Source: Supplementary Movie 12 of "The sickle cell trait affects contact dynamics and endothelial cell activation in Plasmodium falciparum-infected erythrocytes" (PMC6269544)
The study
The authors pass human red blood cells infected with the malaria parasite Plasmodium falciparum (strain FCR3) through a flow chamber lined with a confluent layer of human dermal microvascular endothelial cells. They compare red cells with normal haemoglobin (HbAA) and red cells from sickle cell trait carriers (HbAS), at two parasite stages, trophozoite and schizont.

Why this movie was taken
It is a further example of one condition, an HbAS red cell with a schizont-stage parasite (36 ± 6 h after invasion). Parasite DNA is labelled with SYBR Green, shown here in greyscale; the endothelial cells are not labelled. Focus is set on top of the endothelial layer, so the spot's brightness is used to follow the vertical position of the off-centre parasite. Single panel, 40× fluorescence microscopy, wall shear stress 0.03 Pa. The methods give 0.033 s between recorded images; no clock is printed. Scale bar (white, lower right) 20 µm.

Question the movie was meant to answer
How does the infected cell move along the endothelial surface under flow, and how do its speed and brightness behave over time?

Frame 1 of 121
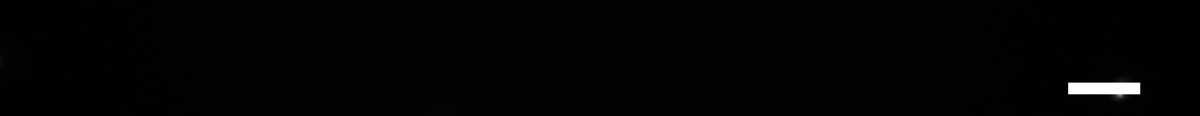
The system is a red cell colonised by *P. falciparum*, meeting a vessel wall. By the schizont stage the parasite has replicated its DNA several times, and the SYBR Green signal marks those nuclei, packed off-centre in a host cell that is typically rounder and stiffer than an uninfected one. From other work, the parasite exports PfEMP1 to knobs on the red cell membrane, where it binds endothelial receptors such as CD36 and ICAM-1. This cytoadhesion holds infected cells in microvessels and keeps them from clearance in the spleen. In HbAS cells, PfEMP1 display is reduced and knobs are fewer, larger and more dispersed, so adhesion is weaker.

At 0.03 Pa, shear pushes the cell along and turns it while bonds form at its front and break at its rear. If it rolls or flips, the off-centre parasite should rise and fall relative to the focal plane, making brightness oscillate; smooth sliding should not.

For now, the stretch of endothelium in view carries no clearly focused parasite. Only very faint glows show, at one end of the strip and beside the scale bar; either could be an infected cell at the edge of view or out of focus, so motion and adhesion cannot yet be judged.

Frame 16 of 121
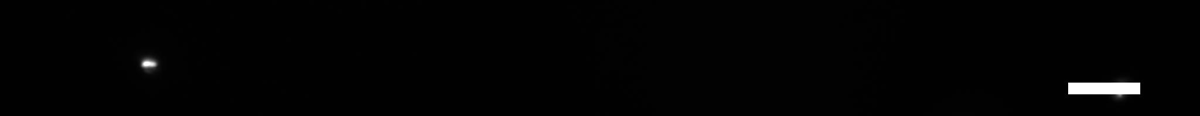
The infected red cell has entered and is travelling steadily downstream along the endothelium without arresting. The faint glow at the upstream end was this cell arriving, while the one beside the scale bar has not moved. The parasite advances almost evenly, about 38 µm between frames 3 and 16, or near 90 µm/s if every recorded image is kept. That is roughly what I would expect for a cell carried close to the wall at this shear, so any PfEMP1 bonds are probably few or brief. Firmer adhesion should produce stop-and-go motion or much slower travel.

The cell also seems to be turning as it goes. The SYBR Green-labelled nuclei form a bright bar with a dimmer side lobe. The lobe sits under the leading half at frames 3 to 6, under the trailing half by frames 10 to 14, and fades by frame 16. The total signal peaks near frame 7, then falls by about a tenth. A parasite passing beneath the cell's centre and starting to rise would do this, although rocking is not yet excluded.

Rolling without slip would turn a cell 6–7 µm across about every seven frames, yet the lobe makes one passage in 13. If this is a turn, the cell is slipping.

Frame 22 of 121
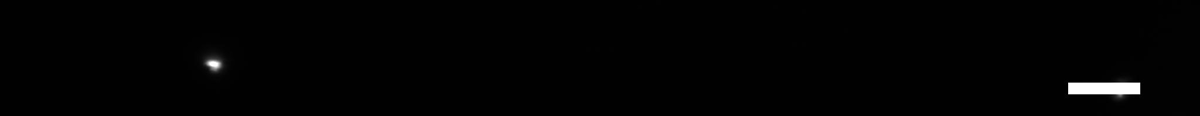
The infected cell appears to complete its first turn, carrying its parasite through a shallow pass over the top while flow moves it on. At frames 16 to 18 the side lobe of the SYBR Green-labelled nuclei is lost, and the total signal is at its lowest, about 12% below its earlier peak. The lobe then returns under the leading end and the signal climbs by about a fifth by frame 22. The parasite briefly speeds up to nearly 100 µm/s around frames 17 to 18, against about 87 µm/s before and after, as expected when it moves forward over the cell's centre.

The outline at frame 22 resembles that at frame 6, so one turn probably takes about 16 frames (0.5 s) and 46 µm. That is roughly twice the cell's circumference, which means turning with slip, as a weakly bound or free cell would do in shear near a wall.

The bar never dims clearly, perhaps because it lies near a tilted turning axis so that mainly the lobe swings; saturation of the bright core could also hide some dimming. The cell advances about 18 µm in six frames without a pause, so PfEMP1 bonds still do not visibly hold it.

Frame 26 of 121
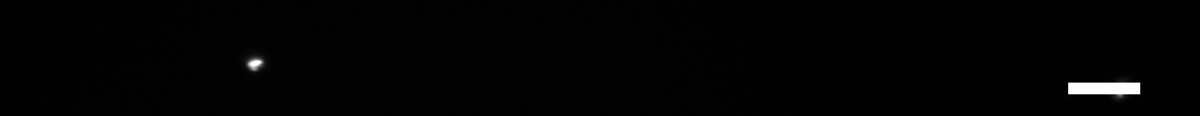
The infected cell now carries its parasite along the wall side of a second turn. The side lobe of the SYBR Green-labelled nuclei passes from under the leading end to under the trailing end between frames 22 and 26, and the slant of the bar reverses. The same change took place around frames 6 to 10, about 16 frames earlier. The total signal is at its highest so far near frames 23 to 24, as expected when an off-centre schizont lies closest to the focal plane on the endothelium.

Rocking could also swing the lobe, but the lobe has now twice gone from leading to trailing while bright and been lost while dimmer, which a full turn explains better. The bar stays about 4 µm long throughout, so it may lie near the turning axis.

The cell advances about 11.5 µm in four nearly equal steps, or about 86 µm/s. No step is short enough to suggest a bond that held for even one frame, so any PfEMP1 contacts remain too weak or brief to slow it noticeably.

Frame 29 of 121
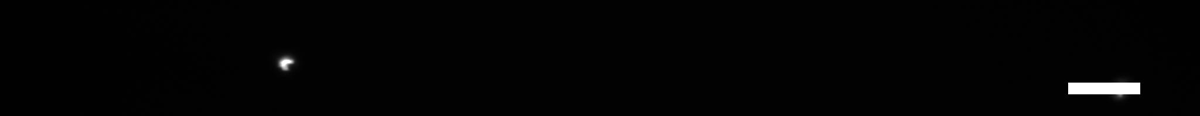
The infected cell turns on, so its parasite now trails behind the wall side of the turn while flow carries the cell at a constant pace. The SYBR Green-labelled nuclei change from a bar with a side lobe into a crescent open on the downstream side, as a notch deepens between bar and lobe. The lobe also trailed around frames 10 to 14, about 16 frames earlier, though the notch was shallower then. The deeper notch probably brings into view a DNA-free part of the schizont, perhaps the food vacuole with its haemozoin, around which the nuclei lie. A small shift in focus or in the turning axis could also sharpen it.

The total signal has begun to slip by a few percent from its recent peak. If the cell repeats its turn every 16 frames or so, the parasite should pass over the top near frames 33 to 34.

The cell advances about 8.6 µm in three nearly equal steps, near 86 µm/s. Rolling without slip would have turned it through about 150°, but the repeat interval suggests about half that. PfEMP1 bonds, if any form, still do not measurably brake it.

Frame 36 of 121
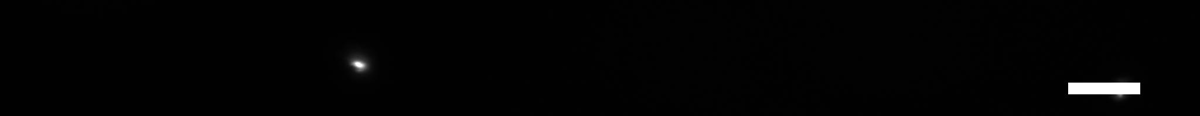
The infected cell carries its parasite over the top again, and this time the pass is easier to see. The SYBR Green-labelled crescent loses its side lobe first. By frames 33 to 34 it is a thin bar in a diffuse halo whose core is no longer saturated, and by frame 36 it has partly recovered as a compact oval. The lobe was lost in the same way at frames 16 to 18, about 16 frames (0.5 s) earlier, but the bar then stayed bright. The total signal falls about a fifth below its peak near frame 23. An off-centre schizont swinging away from the endothelial surface would do this, and the deeper loss of focus suggests it now rises further or the turning axis has begun to shift.

The cell never pauses: it covers about 20 µm in seven frames, near 88 µm/s overall. The steps lengthen from about 2.7 to 3.2 µm around the dimmest frames, as expected if the parasite moves forward over the cell's centre.

The cell travels about 46 µm between the two passes, roughly twice its circumference. That again favours turning with slip over rolling without it.

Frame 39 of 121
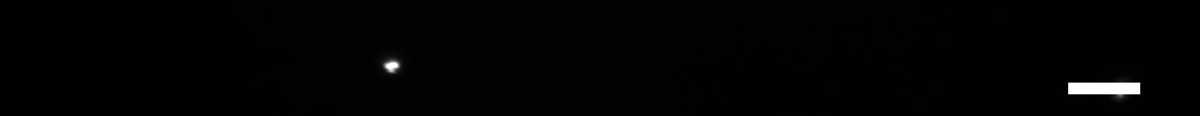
The infected cell brings its parasite back down to the focal plane just above the endothelium while flow carries it on. The SYBR Green-labelled nuclei brighten over three frames as the halo contracts. The bar broadens first, and the mass fills in at frame 38. By frame 39 the lobe lies under the trailing half, with a notch starting on the downstream side.

This is the wall-side view already seen near frames 7 to 8 and 23 to 24, so it now recurs at about 15 to 16 frames. Rocking or a simple lift could restore one such view, but the repeated order, lobe lost in the dimmer phase and passing from leading to trailing in the bright one, makes a full turn likely.

The cell advances about 9 µm in three similar steps, near 90 µm/s. Bringing the parasite close to the surface causes no abrupt braking, which fits PfEMP1 contacts that are absent, sparse or very brief.

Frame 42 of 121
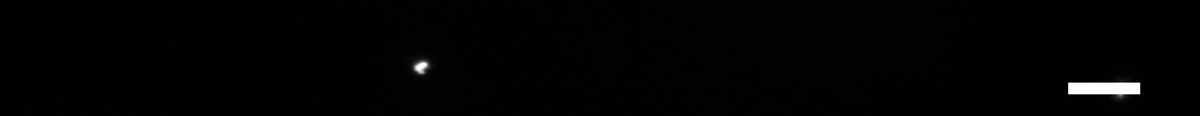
The infected cell has settled into its bright phase: flow carries it on with the parasite close to the focal plane above the endothelium while its nuclei keep turning. The SYBR Green-labelled bar slants progressively across the flow without obvious shortening, and the notch between bar and dimmer lobe opens on the downstream side. The view at frame 42 repeats that of frames 26 to 27, and the lobe trailed in the same way near frames 10 to 11, so the turn keeps a period of about 16 frames (0.5 s).

The parasite advances about 8 µm in three nearly equal steps, near 82 µm/s and slower than the 97 µm/s of the dim phase. That fits an off-centre parasite passing along the wall side of a turning cell, though the change is small and brief PfEMP1 drag cannot be excluded.

At this rate one turn spans about 46 µm, roughly twice the cell's circumference, implying substantial slip. The next pass over the top should come near frame 49.

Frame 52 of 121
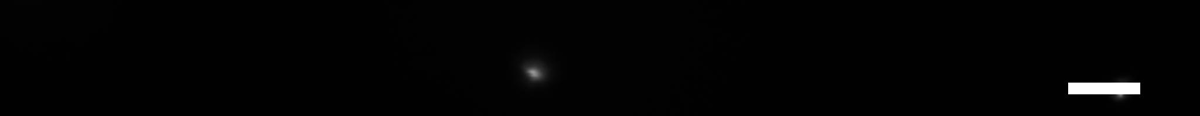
The infected cell turns its parasite over the top once more, on the expected beat but much further out of focus. The SYBR Green-labelled crescent stays in focus to about frame 45 while its lobe weakens. By frame 47 it has blurred into a faint arc, and by frames 49 to 50 only a thin bar in a halo remains. By frame 52 this is a compact, still dim mass that has begun to recover. The bar, halo and oval follow the same order as in the last dim phase, about 16 frames (0.5 s) earlier.

The total signal drops by about 40%, twice the fall near frame 33. The cell has also drifted sideways across the flow since it entered, and the parasite shifts a further 1.6 µm in this interval. The turning axis may therefore be tilting so that the whole nuclear mass, bar included, now swings away from the wall; the whole cell rising is the alternative.

The parasite speeds up from about 85 to nearly 110 µm/s as it dims, as expected when it passes over the cell's centre, though faster flow at a greater height could add to this. One turn spans about 48 µm, over twice the cell's circumference. Such slip suggests PfEMP1 bonds contribute little.

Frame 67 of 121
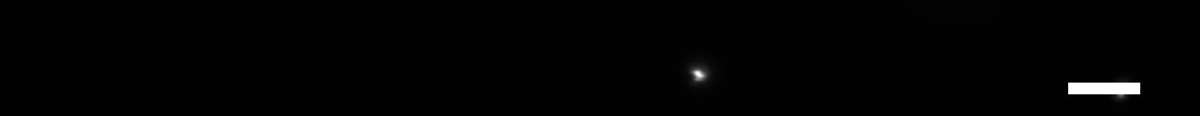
The infected cell completes another turn, so continuous turning along the endothelium is clearly its sustained motion. The SYBR Green-labelled parasite recovers only partly, to a compact mass at frames 56 to 57 with about four fifths of the earlier peak signal. It blurs into a faint arc by frame 62, is dimmest as a weak ring at frame 63, and is sharply bright again at frame 67. Passes over the top near frames 33, 49 and 63 are 14 to 16 frames (about 0.5 s) apart. The nuclear crescent opens downstream in frame 62 but upstream by frame 65, a fore-aft mirroring expected if the off-centre schizont passes over the cell. This argues against simple lifting or rocking.

The weak recovery near frame 56 suggests the cell rode a little higher or its turning axis was still shifting. Its sideways drift has now almost stopped, and the two arms of the crescent are becoming more equal, which fits a new, steadier axis across the flow.

Speed follows the cycle: about 84 µm/s after the partial recovery and near 112 µm/s through the dim phase, though the crescent's reversal may exaggerate that peak. The cell averages about 92 µm/s and never stops. It travels roughly twice its circumference per turn, so PfEMP1 contacts probably neither hold it nor enforce rolling without slip.

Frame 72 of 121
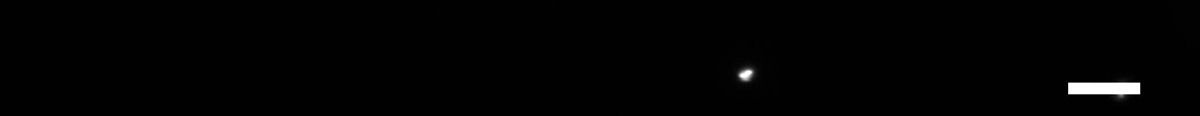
The infected cell carries its parasite through the wall side of another turn. The SYBR Green-labelled nuclei brighten and their halo shrinks from frame 67 to 70, so the off-centre schizont is probably sinking towards the endothelium. Meanwhile the upstream notch fills in, the nuclei pass through a compact wedge at frames 69 to 70, and by frame 72 the bar slants the other way with the notch opening downstream. This reverses the mirroring seen across the last dim phase, as expected if the nuclei pass over and then under the cell's centre. The same reversal marked the earlier wall passes, near frames 23 to 26 and 38 to 41.

The parasite advances about 13 µm in five nearly equal steps, near 80 µm/s, the slow part of its cycle. Backward motion of the cell's wall side explains this without PfEMP1 braking, though weak drag remains possible. If the rhythm holds, dimming should return around frames 77 to 79.

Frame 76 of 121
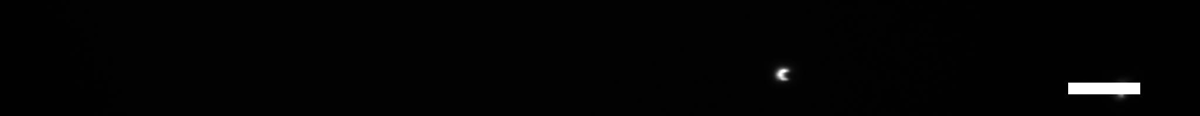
The infected cell appears to be carrying its parasite through the trailing part of its turn, after the pass along the wall and before the next rise. The SYBR Green-labelled nuclei stay in focus, but the dimmer lobe strengthens until it nearly matches the bar, and the notch deepens into a crescent with two similar arms, open downstream. A less even crescent came a few frames before the dim phases near frames 33 and 49.

It opened upstream at frame 65, as the parasite was coming down. A nuclear cup whose hollow faces the cell's centre would do this, probably trailing now and leading then. That supports a full turn more than rocking. The more equal arms suggest the parasite now lies nearer the plane in which the cell turns.

The dimming is not yet due, but the arms thin and the signal has fallen about a tenth by frame 76, so the rise is probably starting. The parasite advances about 10 µm in four nearly equal steps, near 76 µm/s. This fits the cycle's slow part, and no step shows PfEMP1 bonds halting the cell.

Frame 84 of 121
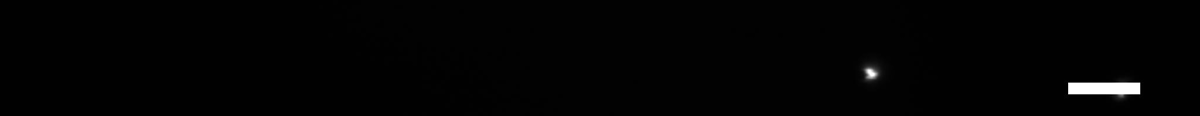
The infected cell turns its parasite over the top once more, and this turn shows the sequence most clearly. The SYBR Green-labelled nuclei trail as a sharp crescent open downstream until frame 77. They dim into a ring at frames 79 to 80, then form a crescent open upstream by frame 81. A cup of nuclei with its hollow facing the cell's centre would look like this: trailing, seen end-on at the top, then leading. Defocus could add to the ring, but rocking would not readily explain the reversal. By frames 83 to 84 the notch is filling and the mass brightens, so the parasite is probably descending towards the endothelium.

The dimming comes about 16 to 17 frames (0.5 to 0.6 s) after the last, close to the interval of the earlier turns, so the rhythm is steady. The parasite speeds up from about 80 to nearly 110 µm/s over the top, without a pause, although the reversing crescent may exaggerate that peak. The cell covers about 45 µm per turn, and this pass again shows no detectable PfEMP1 braking.

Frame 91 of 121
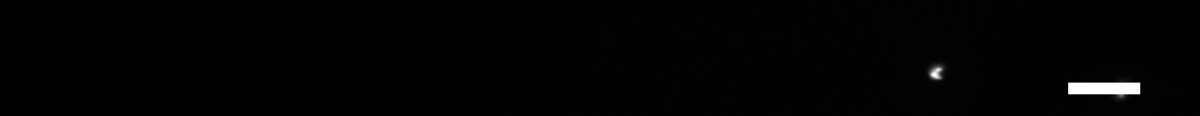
The infected cell carries its off-centre parasite along the wall side of its turn, the complement of the pass over the top around frames 79 to 80. The SYBR Green-labelled nuclei form a cup open upstream at frames 84 to 85, fill into a compact mass with a faintly paler middle by frames 86 to 87, then open downstream from frame 89. They stay sharp and bright throughout, whereas the opposite reversal went through a dim ring. A cup turning end-on near the focal plane, probably with its closed base towards the endothelium, explains this better than rocking.

The compact view comes about 17 frames after the one near frame 70 and 7 to 8 after the ring, so the two half turns take similar times. In other work, round schizont-stage cells roll continuously while disc-shaped trophozoite-stage cells flip (PMC7066226). The fairly even turning fits rolling, though the unlabelled host cell outline cannot confirm it.

The parasite slows from about 87 to 73 µm/s, as the wall side of a turning cell should; the crescent's reversal may exaggerate this. It never stops, so lasting PfEMP1 bonds are unlikely. Dimming should return around frames 95 to 97.

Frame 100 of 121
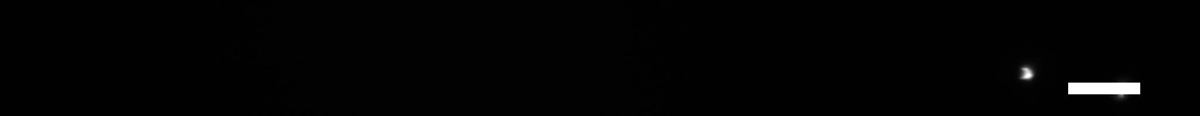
The infected cell rolls its parasite over the top again, at the predicted time. The SYBR Green-labelled nuclear cup trails, open downstream, until frame 94, nearly closes at frame 95, forms a dim ring at frame 96, then opens upstream by frame 97. It brightens at frames 99 to 100 as the notch fills, so the schizont is probably descending towards the endothelium. This ring comes about 16 to 17 frames (0.5 to 0.6 s) after the last, so the turns stay about as regular as before.

The cup's arms stay resolved while dim, unlike the blurred bar near frames 33 and 49. The turning axis has probably settled so that the cup is seen end-on at the top, or the parasite may rise less far from focus; spreading of the nuclei in end-on view could add to the dimming.

Speed rises from about 75 to 100 µm/s over the top and averages 85 µm/s, with no pause. The cell still travels over twice its circumference per turn, about 48 µm, so PfEMP1 bonds again show no detectable hold.

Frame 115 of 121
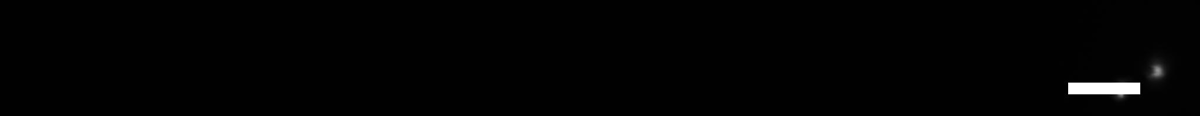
The infected cell keeps rolling along the endothelium but now travels more slowly, averaging about 73 µm/s against 85–92 µm/s earlier. Its SYBR Green-labelled nuclear cup opens upstream at frame 100, turns end-on near frames 103 to 105, and trails open downstream from frame 106. It goes over the top as a dim ring at frame 113, then opens upstream again by frames 114 to 115. This ring comes about 17 frames (0.6 s) after the last, so the turning rate has hardly changed.

The parasite falls to about 61 µm/s on the wall side and speeds up to nearly 100 µm/s over the top. During the wall pass the nuclei look softer and more ring-like than near frame 87, so the cell may be riding closer to the endothelium, with the parasite dipping below focus; a tilted turning axis could also do this.

Because travel slows while turning does not, the distance per turn shortens from about 48 to 41 µm, which means somewhat less slip. Closer approach to the wall could do this through fluid drag alone, and weak, brief PfEMP1 bonds would act in the same direction. The cell still covers nearly twice its circumference per turn and never stops, so firm adhesion remains unlikely.

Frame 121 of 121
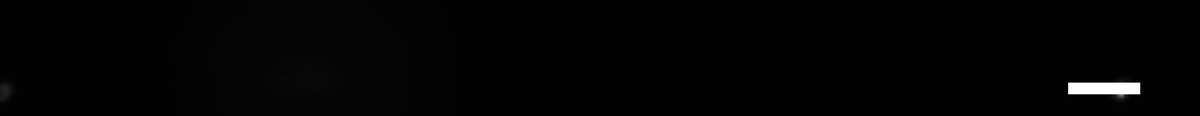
The infected cell rolls its parasite down towards the endothelium once more before flow carries it out of view, still without arresting. The SYBR Green-labelled nuclear cup opens upstream at frames 115 to 116, fills in and brightens by frame 117, and seems to open downstream at frame 118 as it meets the edge of view.

This compact view comes only about 4 frames after the ring, against 7 to 8 before, and the parasite keeps about 98 µm/s where it had previously begun to slow. The slowing in my last note was therefore temporary. The cell may have moved slightly off the wall or lost a brief contact, or its turning axis may have shifted; the cut-off last views leave this open.

Across the whole strip, repeated turning with slip and no pause suggests PfEMP1 bonds on this HbAS cell are too weak or brief to hold it.

A faint haze races downstream from about frame 118 at roughly 800 µm/s, probably another labelled cell higher in faster flow, while a dim spot at the upstream end by frame 121 may be one arriving near the wall. The glow beside the scale bar never moves, so it could be an adherent cell or stuck DNA.

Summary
*P. falciparum* brings adhesive PfEMP1 to the red cell surface, where bonds to endothelial receptors oppose flow. From other work, HbAS cells display less PfEMP1 on fewer, wider knobs, with up to half the adhesion lost (PMC3960211). Shear both pushes and turns a cell near the wall, and the off-centre SYBR Green-labelled schizont reports that turning.

The infected cell entered by about 0.07 s and travelled downstream at close to 90 µm/s. It turned from the start: the lobe of the nuclear mass passed from leading to trailing in the bright phase and was lost in the dimmer one. The parasite passed over the top at about 0.5, 1.1, 1.6, 2.0, 2.6, 3.1 and 3.7 s (frames 17–18, 33, 49, 63, 79–80, 96 and 113). The first dip was only about 12% deep and later ones reached about 40%. From about 2 s the nuclear crescent also reversed, trailing before each pass over the top and leading after it, which supports full turns. Travel slowed to about 73 µm/s between 3.3 and 3.8 s while the turning rate held. The cell then regained speed and left view without arresting.

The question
The HbAS schizont-stage cell most likely rolls along the endothelium with substantial slip. Its brightness oscillates every 14–17 frames (0.5–0.6 s), clearest in frames 29–39, 42–57, 76–91 and 94–118. Speed oscillates in antiphase, roughly 60–85 µm/s on the wall side and 95–115 µm/s over the top, and never reaches zero. Each turn spans 41–48 µm, roughly twice the cell's circumference, so rolling without slip is unlikely.

The study's companion movies put this in context: another HbAS schizont-stage cell averages about 84 µm/s, and two HbAA ones about 42 and 66 µm/s at the same shear. The HbAA cells, too, seem to travel more than a circumference per turn, so it is the higher speed, not slip itself, that fits weaker HbAS adhesion. With so few cells this is only suggestive. The membrane and endothelium are unlabelled, so rolling of a round cell, flipping of a disc, weak bonds and near-wall drift cannot be fully separated; the fairly even turning favours rolling.

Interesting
First, the nuclei form a cup whose hollow seems to face the host cell's centre. They may lie around the food vacuole, or be constrained by the host cell's shape. I am confident of the crescent, less so of its cause. Confocal imaging of nuclei, haemozoin and membrane would test it.

Second, around frames 100–113 travel slowed but turning did not, so the distance per turn fell from about 48 to 41 µm, then travel recovered. Closer approach to the wall, endothelial relief or transient weak bonds could each reduce slip; I have low confidence in any one. Mapping the surface and repeating with receptor-blocking antibodies or on a non-adhesive coating would separate them.

Third, the turning axis probably reoriented. Early on a bar of nuclei stayed bright while a side lobe swung, and the cell drifted about 3 µm across the flow. By about frame 63 the drift had stopped, the dips had deepened, and the whole cup turned end-on as a ring. This would change which membrane patches meet the endothelium. I have moderate confidence, because saturation may hide early dimming and a change in height could contribute. Unsaturated imaging with a membrane label and side view would test it.

